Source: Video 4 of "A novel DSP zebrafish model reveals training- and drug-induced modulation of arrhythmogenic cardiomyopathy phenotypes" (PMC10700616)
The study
Desmoplakin is a protein of desmosomes, and mutations in its human gene are one cause of arrhythmogenic cardiomyopathy, an inherited heart disease. Zebrafish have two copies of the gene, dspa and dspb. The authors made mutants in both and examined heart and circulation in larvae and adults. Most experiments use double heterozygotes (dspa+/-; dspb+/-, called "-ab") compared with wild-type siblings.

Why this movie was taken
Videos 3 and 4 are cited together for blood flow in -ab mutants and controls. By the order of the files this one is probably the -ab mutant, but neither caption nor frames say so. It is a single bright-field view of the rear part of one larva, tail tip to the right, with no fluorescent marker or stain. In the authors' flow analysis, darker grey levels along a vessel are red blood cells and lighter levels are plasma. Larvae were anaesthetised with tricaine for measurements. Age (other larval heart images are at 3 days post fertilization), frame interval and scale are not given for this movie.

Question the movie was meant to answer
How does blood move through the vessels of this larva, and does flow differ between mutant and control?

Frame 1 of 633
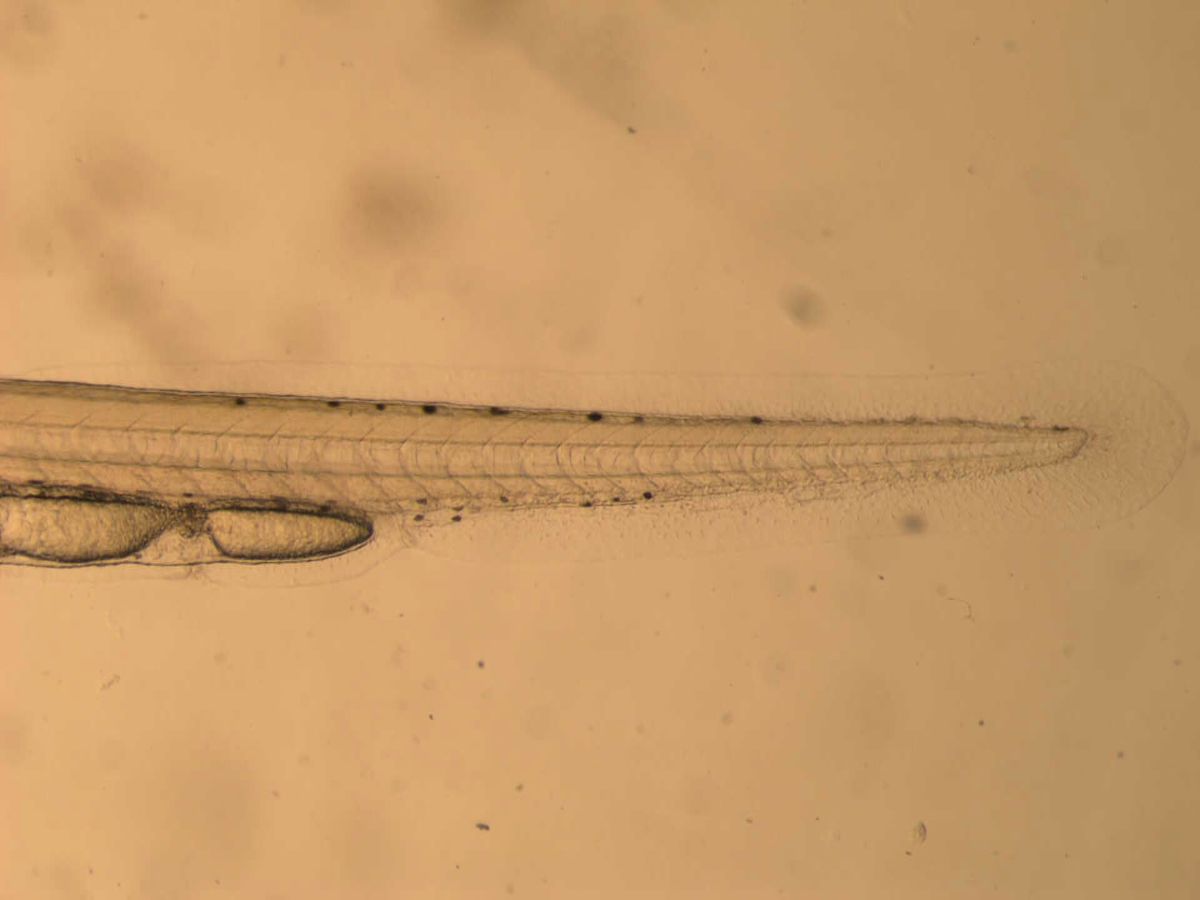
This is the trunk and tail of a zebrafish larva, where the circulation reports on a heart lying outside the view. In zebrafish of this stage, each heartbeat drives nucleated red cells tailward along the aorta and caudal artery, beneath the notochord. They turn back near the tail end and return through the caudal and posterior cardinal veins, while intersegmental vessels run up between the muscle blocks. Desmoplakin anchors desmosomes to intermediate filaments, helping cardiomyocytes stay joined under load. If reduced dosage weakens the beat or disturbs its rhythm, red cells here could move more slowly or unevenly, although vessel resistance, red-cell number and tricaine also affect flow.

The body axis looks well formed: the notochord runs straight to the tail tip, with regular chevron-shaped myotomes, pigmented melanophores along both margins and a thin, intact fin fold. Yolk remains in the extension, so the larva is probably still feeding on it. The yolk is pinched into two parts, with granular tissue at the constriction; that could be uneven resorption or individual variation, and cannot be assigned to genotype. The caudal artery lies just under the notochord and the caudal vein along the lower edge of the tail, each holding small dark grains that may be single red cells. In one still frame they cannot be told from fixed tissue grain, and flow cannot be judged.

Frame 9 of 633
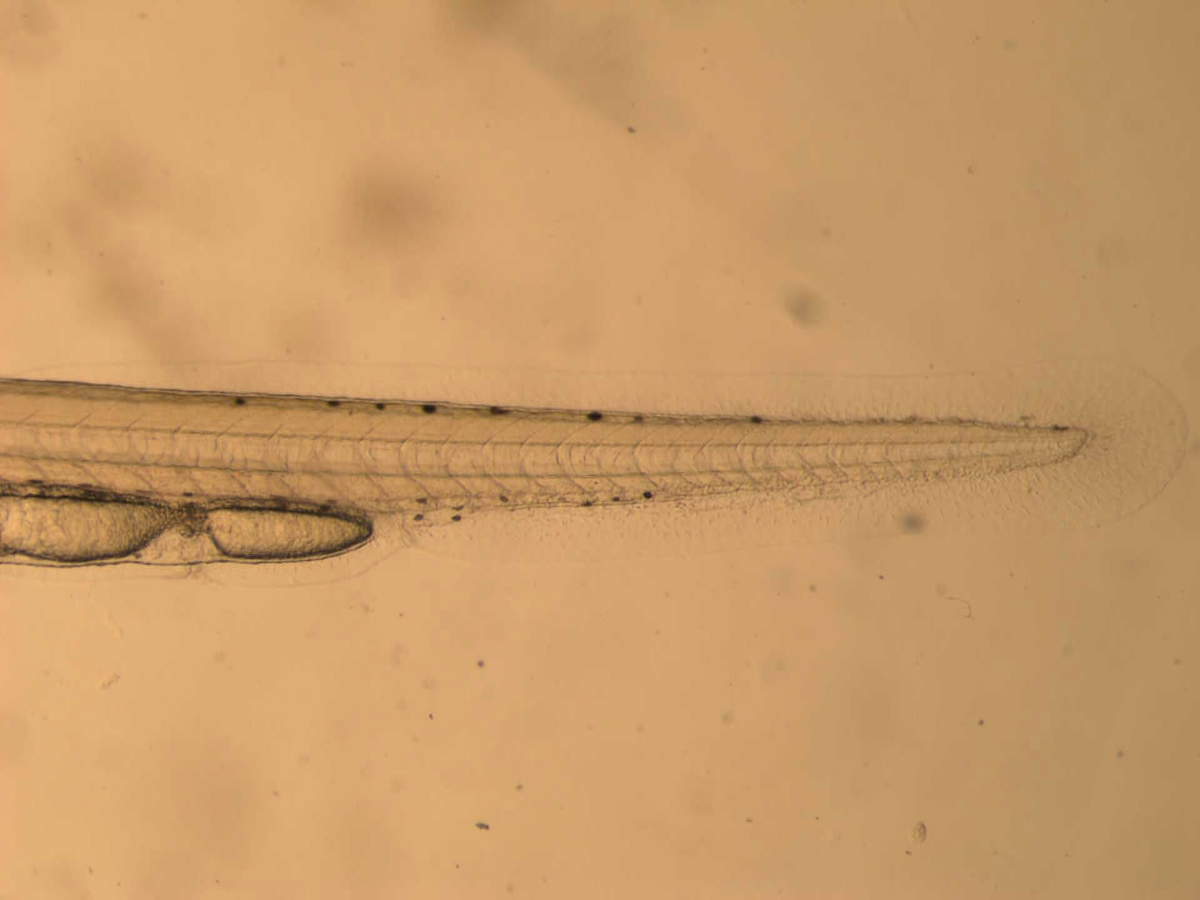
Blood is already flowing: small dark grains, single red cells, step tailward along the caudal artery beneath the notochord, while others move headward through the caudal vein along the lower edge of the tail. Over these eight frames a cell advances about a quarter of a myotome in either vessel. The arterial cells do not advance evenly; they quicken once, as expected if one ejection from the heart passes down the vessel. The venous cells keep a steadier pace.

The trunk muscle stays quiet, with no twitch or bending. That fits tricaine, which acts mainly on neural voltage-gated sodium channels and so silences the nerves driving swimming [PMC4121177]. At the usual dose it has little effect on the embryonic heart, although sensitivity rises with age [PMC4121177]. The still body means the moving grains are blood. Red cells are few here, with long stretches of plasma between them, which is why each can be followed. Any effect of desmoplakin dosage needs a comparison with control larvae.

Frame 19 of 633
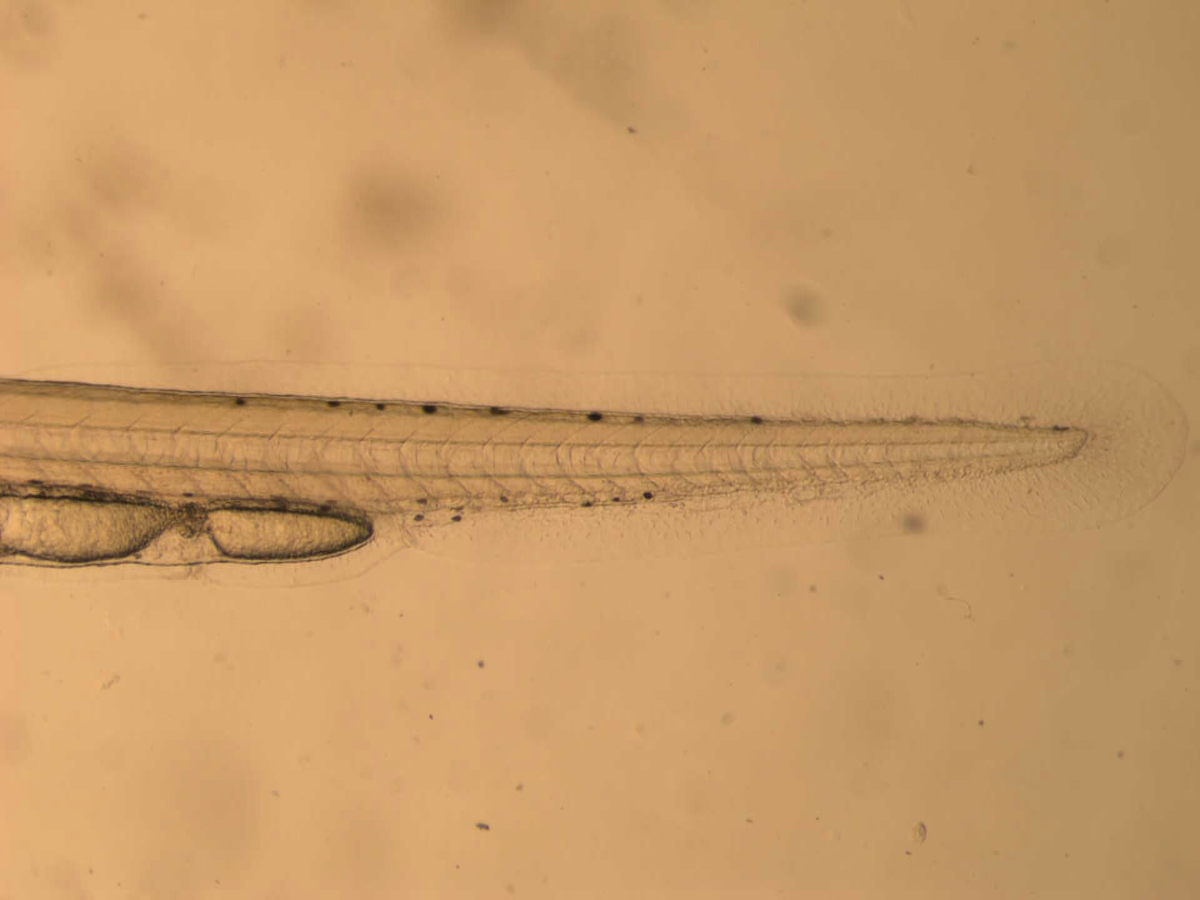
The heart delivers another pulse: red cells in the caudal artery slow, then surge tailward again near the end of this interval, about ten frames after the previous surge. They slow between pulses but do not run backward, so the artery keeps forward pressure through the resting phase. In the caudal vein, red cells continue headward at an almost constant pace, as expected once the small vessels of the tail have damped the pulse.

The arterial stream remains mostly plasma toward the tail, with single cells well separated. The caudal vein nearer the yolk is more crowded, so red cells are unevenly spread around this circuit. The trunk muscle stays relaxed and the yolk constriction keeps its shape, so it is probably a lasting feature of this larva's yolk extension rather than a passing contraction. Genotype cannot be inferred from these few pulses.

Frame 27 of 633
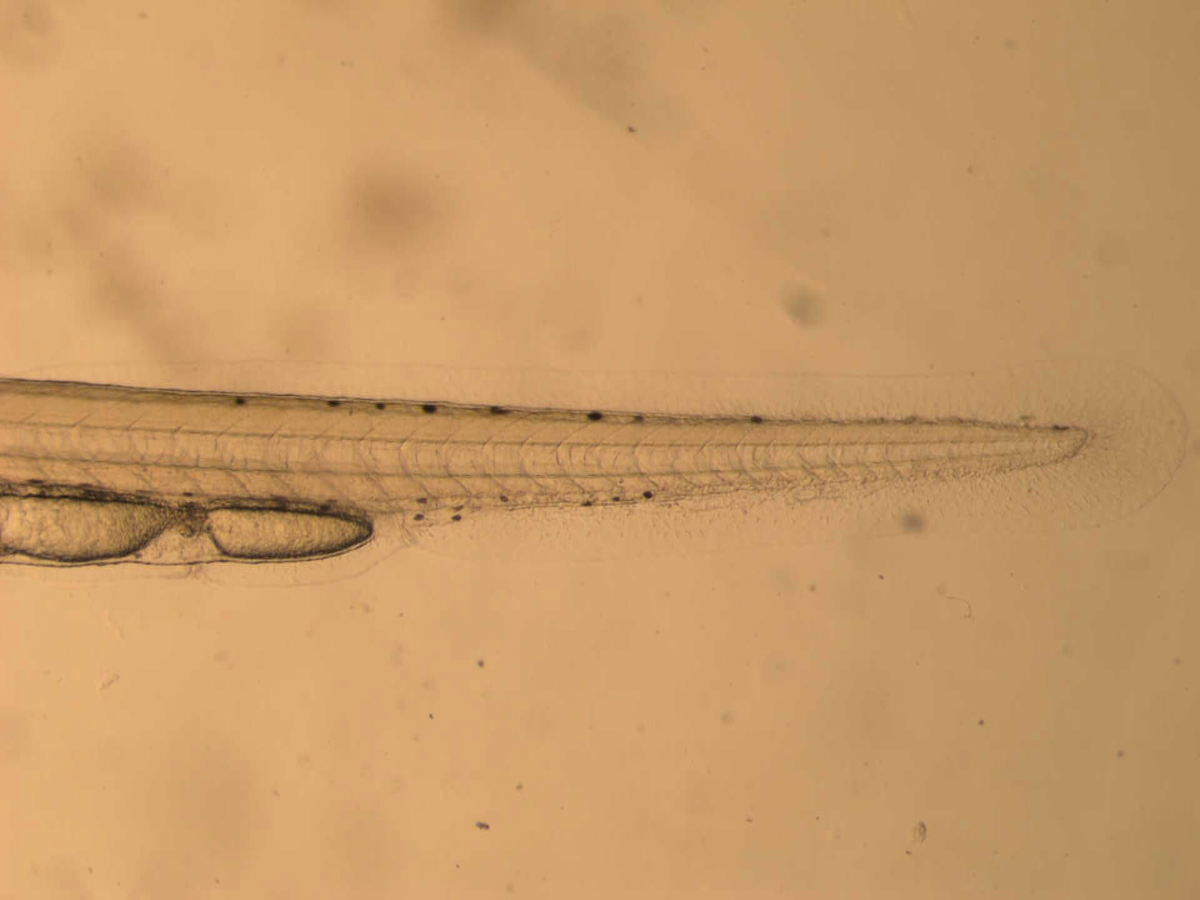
A third surge reaches the caudal artery, so the beat is visibly repeating, roughly every ten to eleven frames. Red cells slow between surges and then jump tailward, without going into reverse. The venous return stays headward and smoother, so most of the pulse is lost between artery and vein.

No myotome border or yolk outline shifts in time with these pulses: the pulse moves the blood but does not visibly rock the rear trunk. The frame interval is unknown, so the beat cannot be given in seconds, but at 30 frames per second it would be close to three per second, ordinary for a zebrafish larva. Flow speed depends on stroke volume, vessel width and resistance as well as rate, so a normal rhythm here would not by itself rule out a weak beat or an effect of desmoplakin dosage.

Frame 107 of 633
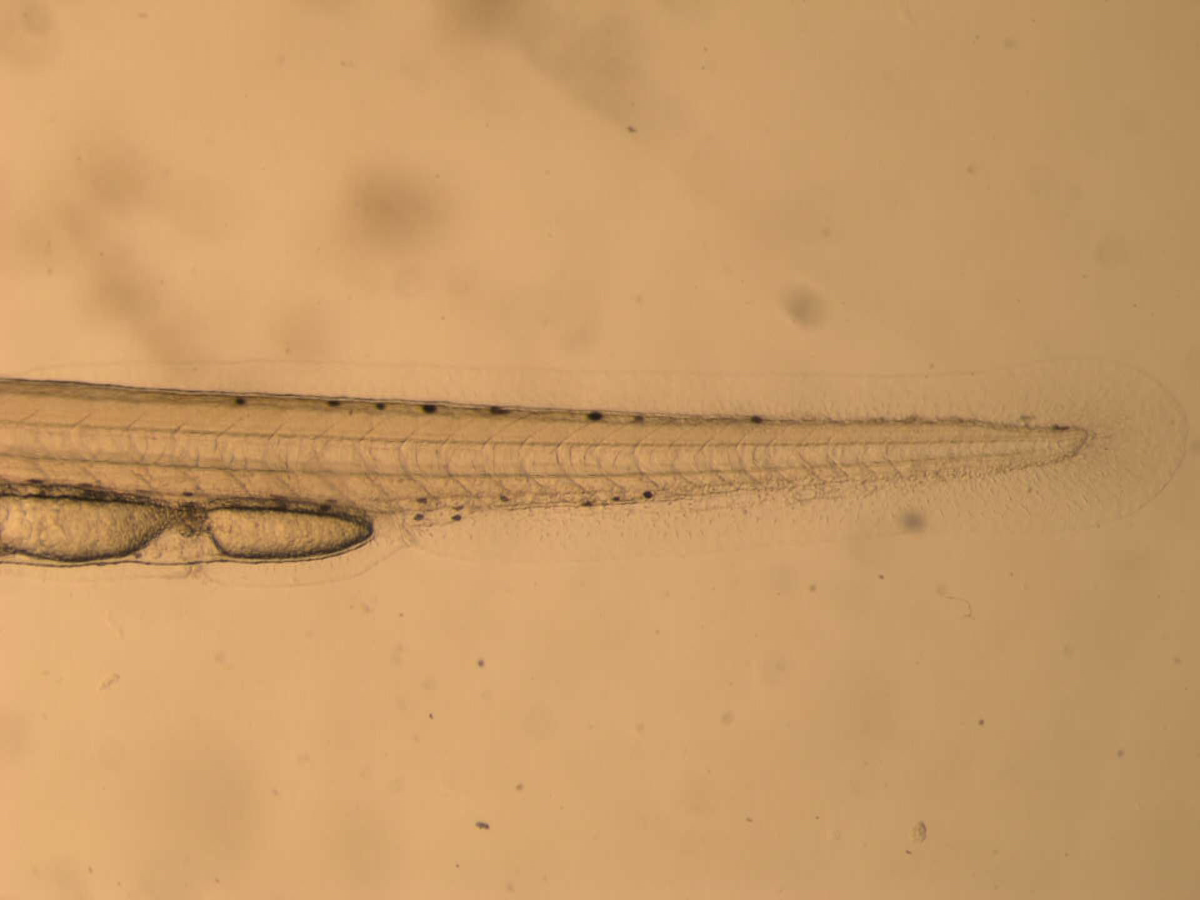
A train of closely packed red cells now enters the caudal artery behind the plasma-rich stretch, so the blood reaching the tail becomes richer in cells. Its leading edge passes the end of the yolk around frame 50 and by frame 107 lies about four to five myotomes beyond it, carried tailward by some seven heartbeats. Ahead of it the artery is still mostly plasma with scattered cells. Blood is therefore not evenly mixed in this larva; cells could have been held up upstream and then released, but that lies outside the view.

In the caudal vein near the yolk, red cells are crowded and some move slowly, while those nearer the tail return headward singly or in loose groups. No vessel shows a standing stop. Arterial cells now cover a myotome in roughly 25 to 30 frames, in steps that match the beat. The trunk muscle stays relaxed and the yolk constriction keeps its shape, which further supports a stable feature rather than a slow contraction.

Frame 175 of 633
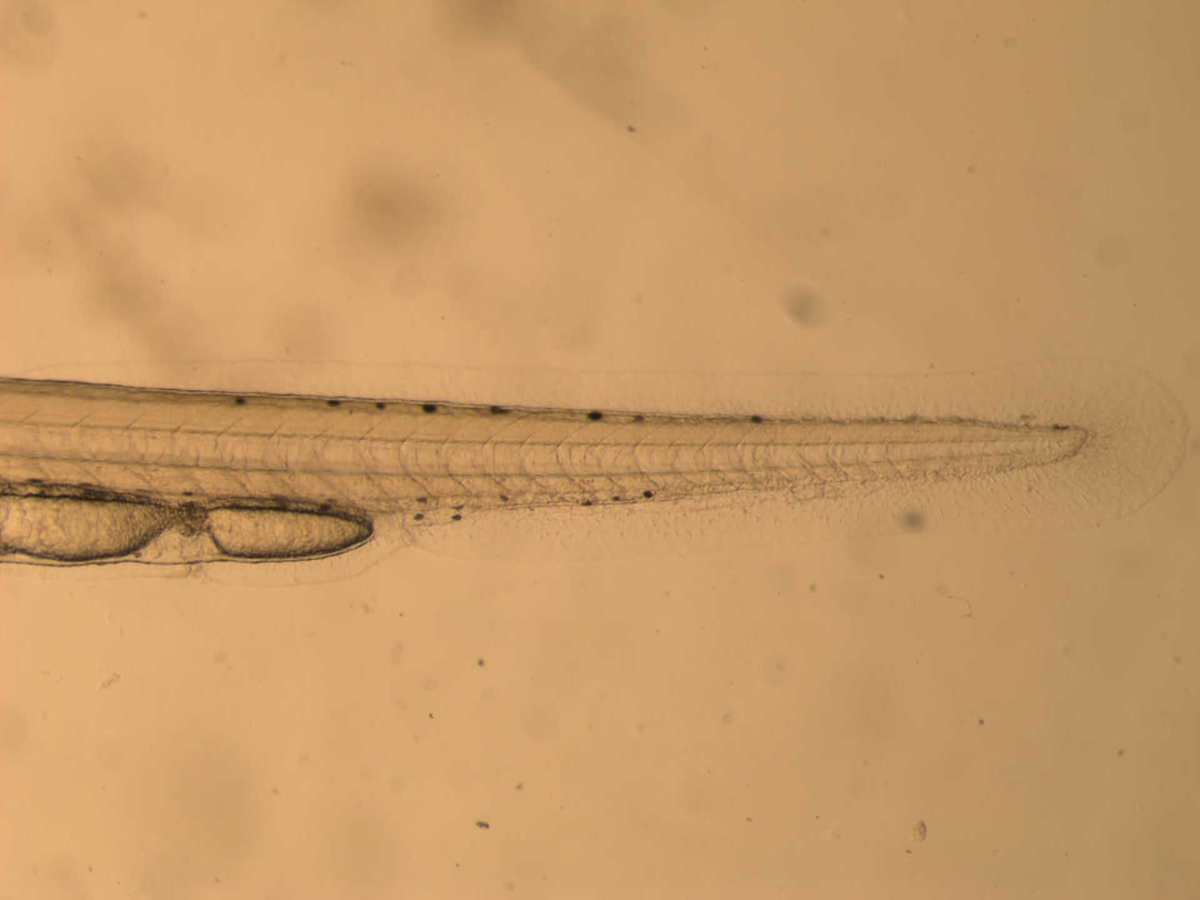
The dense train of red cells keeps moving down the caudal artery, its leading edge travelling from about four or five to about seven or eight myotomes beyond the yolk over some six beats. Around frames 149 to 157 the arterial cells almost halt between two pulses, then surge on. The next pulse comes close to its expected time, so no beat is missed. The near-halt could be a somewhat weaker push or a longer relaxation, but the recording also repeats images here and may exaggerate it. Venous cells keep moving headward throughout, so the circuit does not stop.

The skin beneath the yolk extension and the fin fold keep their outlines, so fluid is not visibly accumulating in the tissues here. In zebrafish larvae, a failing heart often causes oedema, but this usually shows first around the heart and yolk, mostly outside this view, and develops over hours. The unchanged outline is thus weak evidence about cardiac function. The trunk stays relaxed, consistent with continuing anaesthesia.

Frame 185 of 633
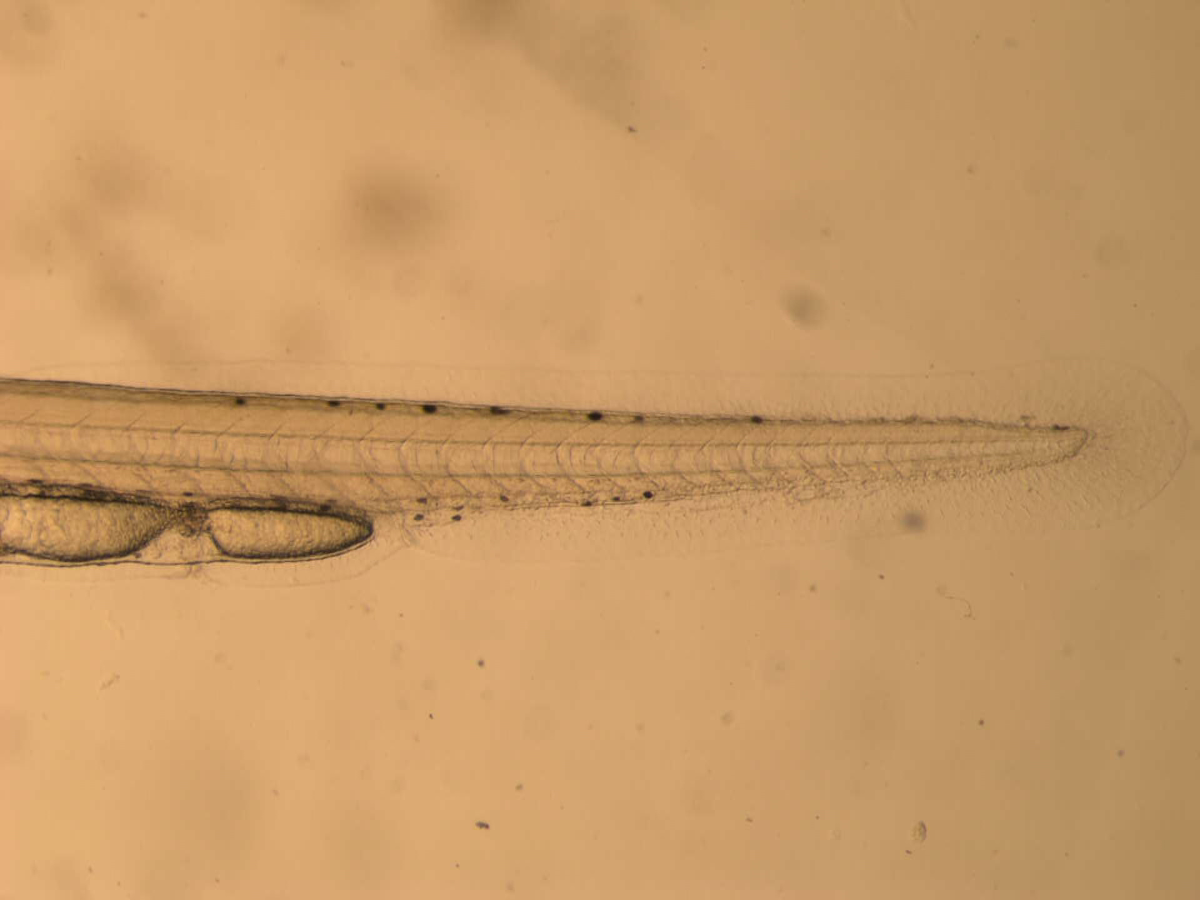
These ten frames hold about one heartbeat, and the red cells show it: cells in the caudal artery speed up to roughly two and a half times the rate of their slowest moments, then fall back, while still moving tailward. Across the beat they advance about half a myotome. Since the heart is not in view, this stepwise advance is the best evidence here that it ejects and refills in order. No widening of the vessel accompanies it, but the artery is too narrow at this magnification for small changes to show.

In the caudal vein the cells drift headward with little sign of the beat. The strip above the yolk is not all vessel: in zebrafish larvae the gut tube and pronephric ducts also run there, and melanophores darken its lower edge. The gut makes no visible contraction wave, so the headward movement of grains there is venous blood rather than gut motion. The trunk muscle stays relaxed.

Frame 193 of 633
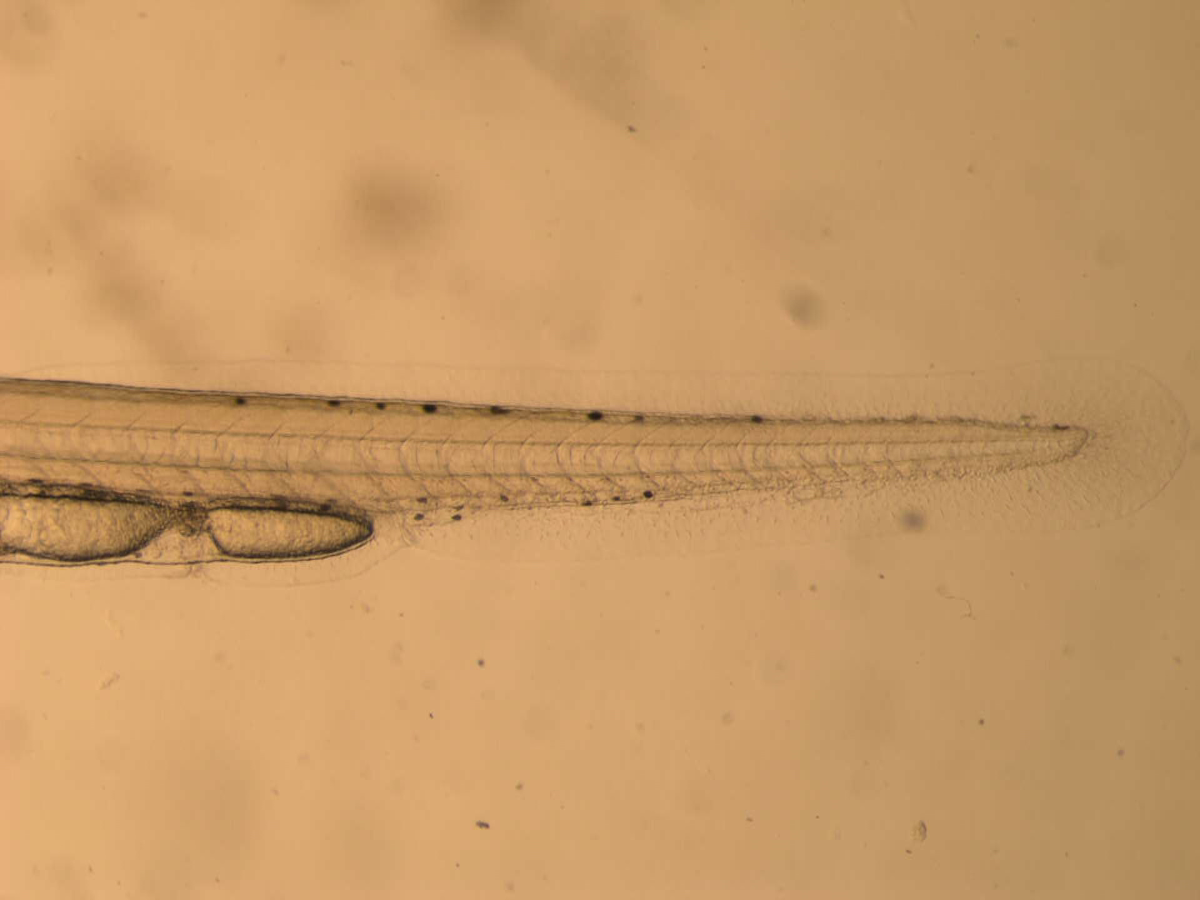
Red cells continue tailward in the caudal artery and headward in the vein, with another arterial surge in these eight frames, but none enters the intersegmental vessels. Between the myotomes, where these side branches should climb from the artery toward the back, no cell moves, although single cells are easily followed in the axial vessels beneath. The branches are narrow and normally pass cells almost in single file, so moving cells should show.

The branches may be open but carrying only plasma, since few cells are available and low pressure favours the main channel. They may also be unlumenised, blocked or not yet perfused in this larva. A weak heart could contribute through low driving pressure, but so could low red-cell number, age or tricaine. Which of these applies cannot be read from this view, and whether reduced desmoplakin is involved needs siblings.

